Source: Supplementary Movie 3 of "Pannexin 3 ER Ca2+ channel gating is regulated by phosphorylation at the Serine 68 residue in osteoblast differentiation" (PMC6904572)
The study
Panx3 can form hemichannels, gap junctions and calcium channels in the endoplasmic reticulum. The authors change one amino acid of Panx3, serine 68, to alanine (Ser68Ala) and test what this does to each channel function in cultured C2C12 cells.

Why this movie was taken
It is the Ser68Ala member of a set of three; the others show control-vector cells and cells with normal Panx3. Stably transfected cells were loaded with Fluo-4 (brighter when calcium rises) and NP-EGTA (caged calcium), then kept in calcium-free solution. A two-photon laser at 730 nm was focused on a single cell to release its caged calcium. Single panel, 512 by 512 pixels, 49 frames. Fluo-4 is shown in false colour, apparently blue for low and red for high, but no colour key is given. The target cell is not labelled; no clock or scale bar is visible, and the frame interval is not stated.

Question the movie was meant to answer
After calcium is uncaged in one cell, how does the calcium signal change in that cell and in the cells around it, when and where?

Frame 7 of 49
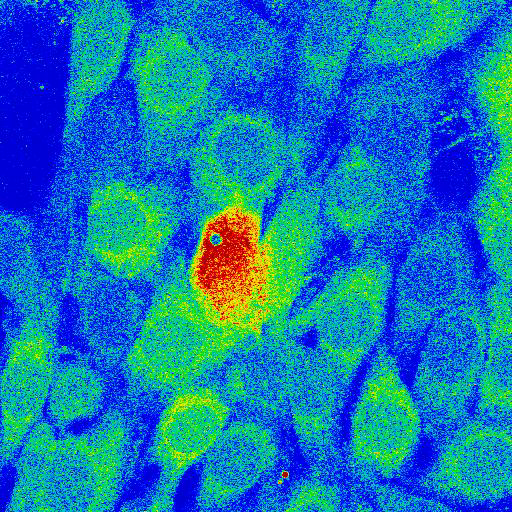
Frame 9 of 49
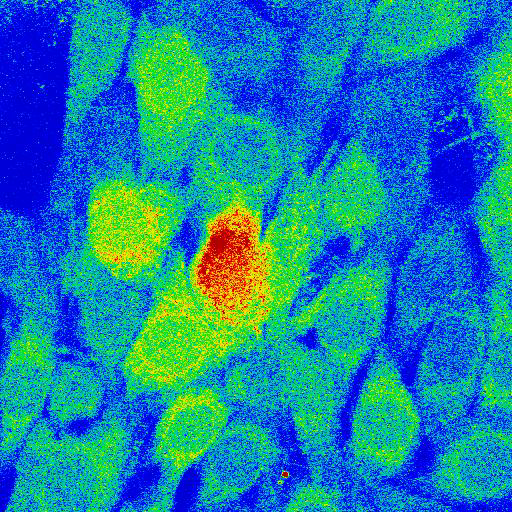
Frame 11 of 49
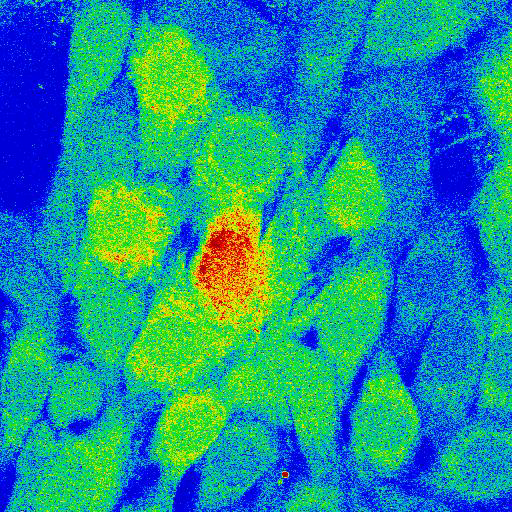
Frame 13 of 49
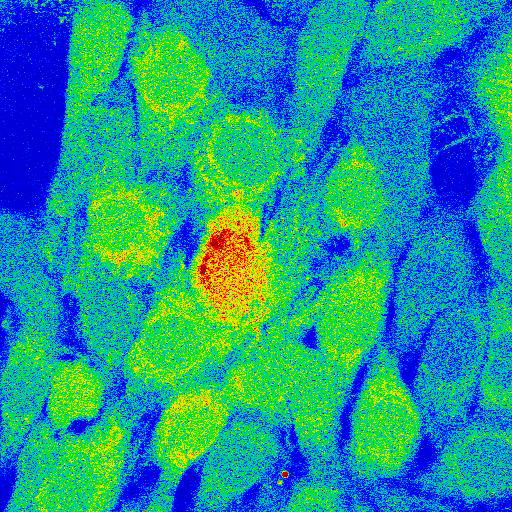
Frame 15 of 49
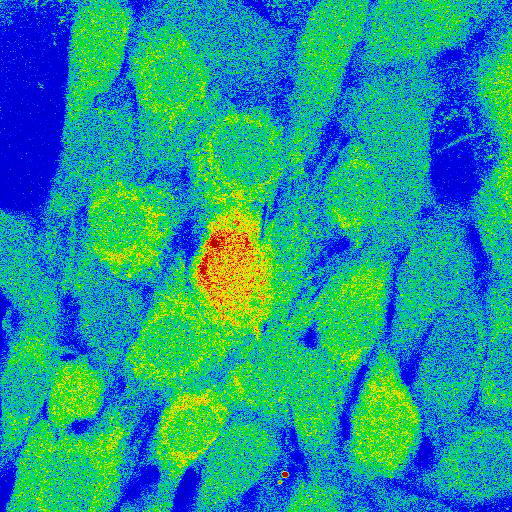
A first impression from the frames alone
The mutant separates reach of the wave from the size and duration of each cell's response. Seen, using measurements already in the notes: the wave covers a similar share of the sheet in mutant and normal-Panx3 movies and does not spread with vector, but mutant neighbours rise about half as high and only about 2% of cell area remains raised at frame 25 against about two thirds. Inference: serine 68 may matter little for the step that carries the signal between cells and more for the step that amplifies and sustains calcium within each cell, such as ER release or repeated ATP release. The early peak could then come mainly from IP3 receptors. Expression level, dye load and flash strength could still produce this pattern.

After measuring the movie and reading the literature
Mutant pannexin 3 wave: weaker, shorter cell responses
In one movie of each kind, cells with mutant pannexin 3 passed a calcium wave outward at about the same pace as cells with the normal protein, but each neighbour's calcium rise was about half to two thirds as large and about a third shorter, which the paper's own graph also shows without comment.

What cannot be tested here comes first: there is one mutant movie, with no replicate dish, blocker, dye-transfer assay or matched flash, so cause and mechanism are inference.

Freeing caged calcium in one cell sets off a wave through cells carrying normal or Ser68Ala pannexin 3, but hardly any in vector cells. The first reader said the mutant keeps the reach of the wave but loses height and duration in each cell.

Height: confirmed in these two dishes. Among responders the median rise is 0.55 in the mutant (n=16) and 0.86 in normal Panx3 (n=18); 1 of 18 mutant and 13 of 23 normal cells exceed 0.75. Matching baseline brightness keeps the gap, as does matching near distance; at 200-260 px it is not significant. The ratio depends on the assumed colour table, the direction does not. The flash was not weaker in the mutant target.

Duration: confirmed, more moderately than '2% against two thirds'. Mutant responses last 8 frames at half height against 12.5, and 8 against 13 among cells of similar amplitude (n=11 and 10, p=0.012). At frame 25, 2 of 18 mutant and 14 of 23 normal cells are still raised. I first suspected dimming; the mutant movie does dim faster before the flash, but its non-responding tiles had lost only 2% by frame 25, so dimming is a minor part.

Reach: only roughly equal. Onset by distance matches, and 16 of 18 against 18 of 23 cells respond, but the outermost ring has 40% mutant against 92% normal tiles responding, and the field cuts off both waves.

The dishes were not imaged alike: mutant noise is nearly double, and dye and buffer load are unknown.

The proposed mechanism is the paper's own conclusion: Ser68Ala blocks ER calcium release while ATP release and propagation are 'not affected'. Fig. 5A shows the mutant's ATP response at vector level, Fig. 5B equal ATP release. Fig. 5Cb plots smaller, shorter neighbour transients in the mutant; no text I read mentions it. The IP3-receptor source of the remaining peak is untested.

Nearest elsewhere, ER-located Panx1 releases calcium while surface Panx1 spreads the wave by ATP, and astrocyte waves separate reach from persistence.

So the contrast is seen in one pair of movies, already plotted and mostly already interpreted. What remains is a note that a wave assay offered as evidence of 'not affected' contains a difference in response size and length.

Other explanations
1. Dish or acquisition differences (dye, caged-calcium buffer load, imaging): mutant pixel noise 0.102 vs 0.055. Pre-flash dimming is 0.76 vs 0.22% per frame, yet non-responding mutant tiles stand at 0.98 of baseline at frame 25 and 0.82 at frame 49 (normal 1.02 and 0.94), so dimming is a minor cause at frame 25, though tiles with small rises may mask some. Baseline-matched cells still differ. Extra buffering stays untested. About 25%.
2. Lower mutant protein or clone differences: mRNA similar, V5 band looks a little fainter by eye (not quantified). About 10%.
3. Reduced junctional or ATP transfer: not favoured by matched onsets and equal ATP release, but a smaller ATP dose would also give smaller, shorter responses and fewer far responders. About 5-10%.
4. Weaker flash: not supported; the mutant target rose at least as much.
5. Unequal frame interval (not stated): could alter duration and pace but not amplitude; Fig. 5Cb, in seconds, also shows shorter mutant neighbour transients.

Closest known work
PMC6904572 (source; opened in passages and figures): nearest. Same conclusion that Ser68 controls ER release but not ATP release or propagation, and plots smaller, shorter mutant neighbour transients. Left as new: only that the difference is counted per cell in the movie, survives amplitude matching for duration, and sits awkwardly with 'not affected'.
PMC7325310 (opened in passages): Panx1 in cancer cells, ER-located channel releases calcium while the plasma-membrane pool spreads waves by ATP; same division of labour, different pannexin and stimulus.
PMC5640625 (opened in passages): astrocyte waves; calcium-free medium removes the persistent part without changing propagation; distal transient rises depend on IP3-induced release. Same separation of reach and duration, different cells and cause.
The 2011 Panx3 ER-channel paper (ref. 5) could not be opened (two guessed ids not in the collection; searches 23, 24); untested.

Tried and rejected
My own first reading, that dimming and threshold explain most of the frame-25 gap, was weakened by two tests: non-responding mutant tiles had lost only 2% by frame 25, and duration differs at matched amplitude. Scaling normal traces to 0.55 without dimming still leaves 62% of tiles raised at frame 25, against 17% seen in the mutant. Also rejected: mean RGB as a calcium measure (non-linear colours; three tables tried); weaker flash; distance dilution (mutant peaks lower in every ring). Normal disc E lay on background (F0 near 0) and was dropped. Linear drift correction may over-correct; raw widths were 7 vs 10 frames (including disc E). Late red cell in the vector movie (frame 50) not pursued.

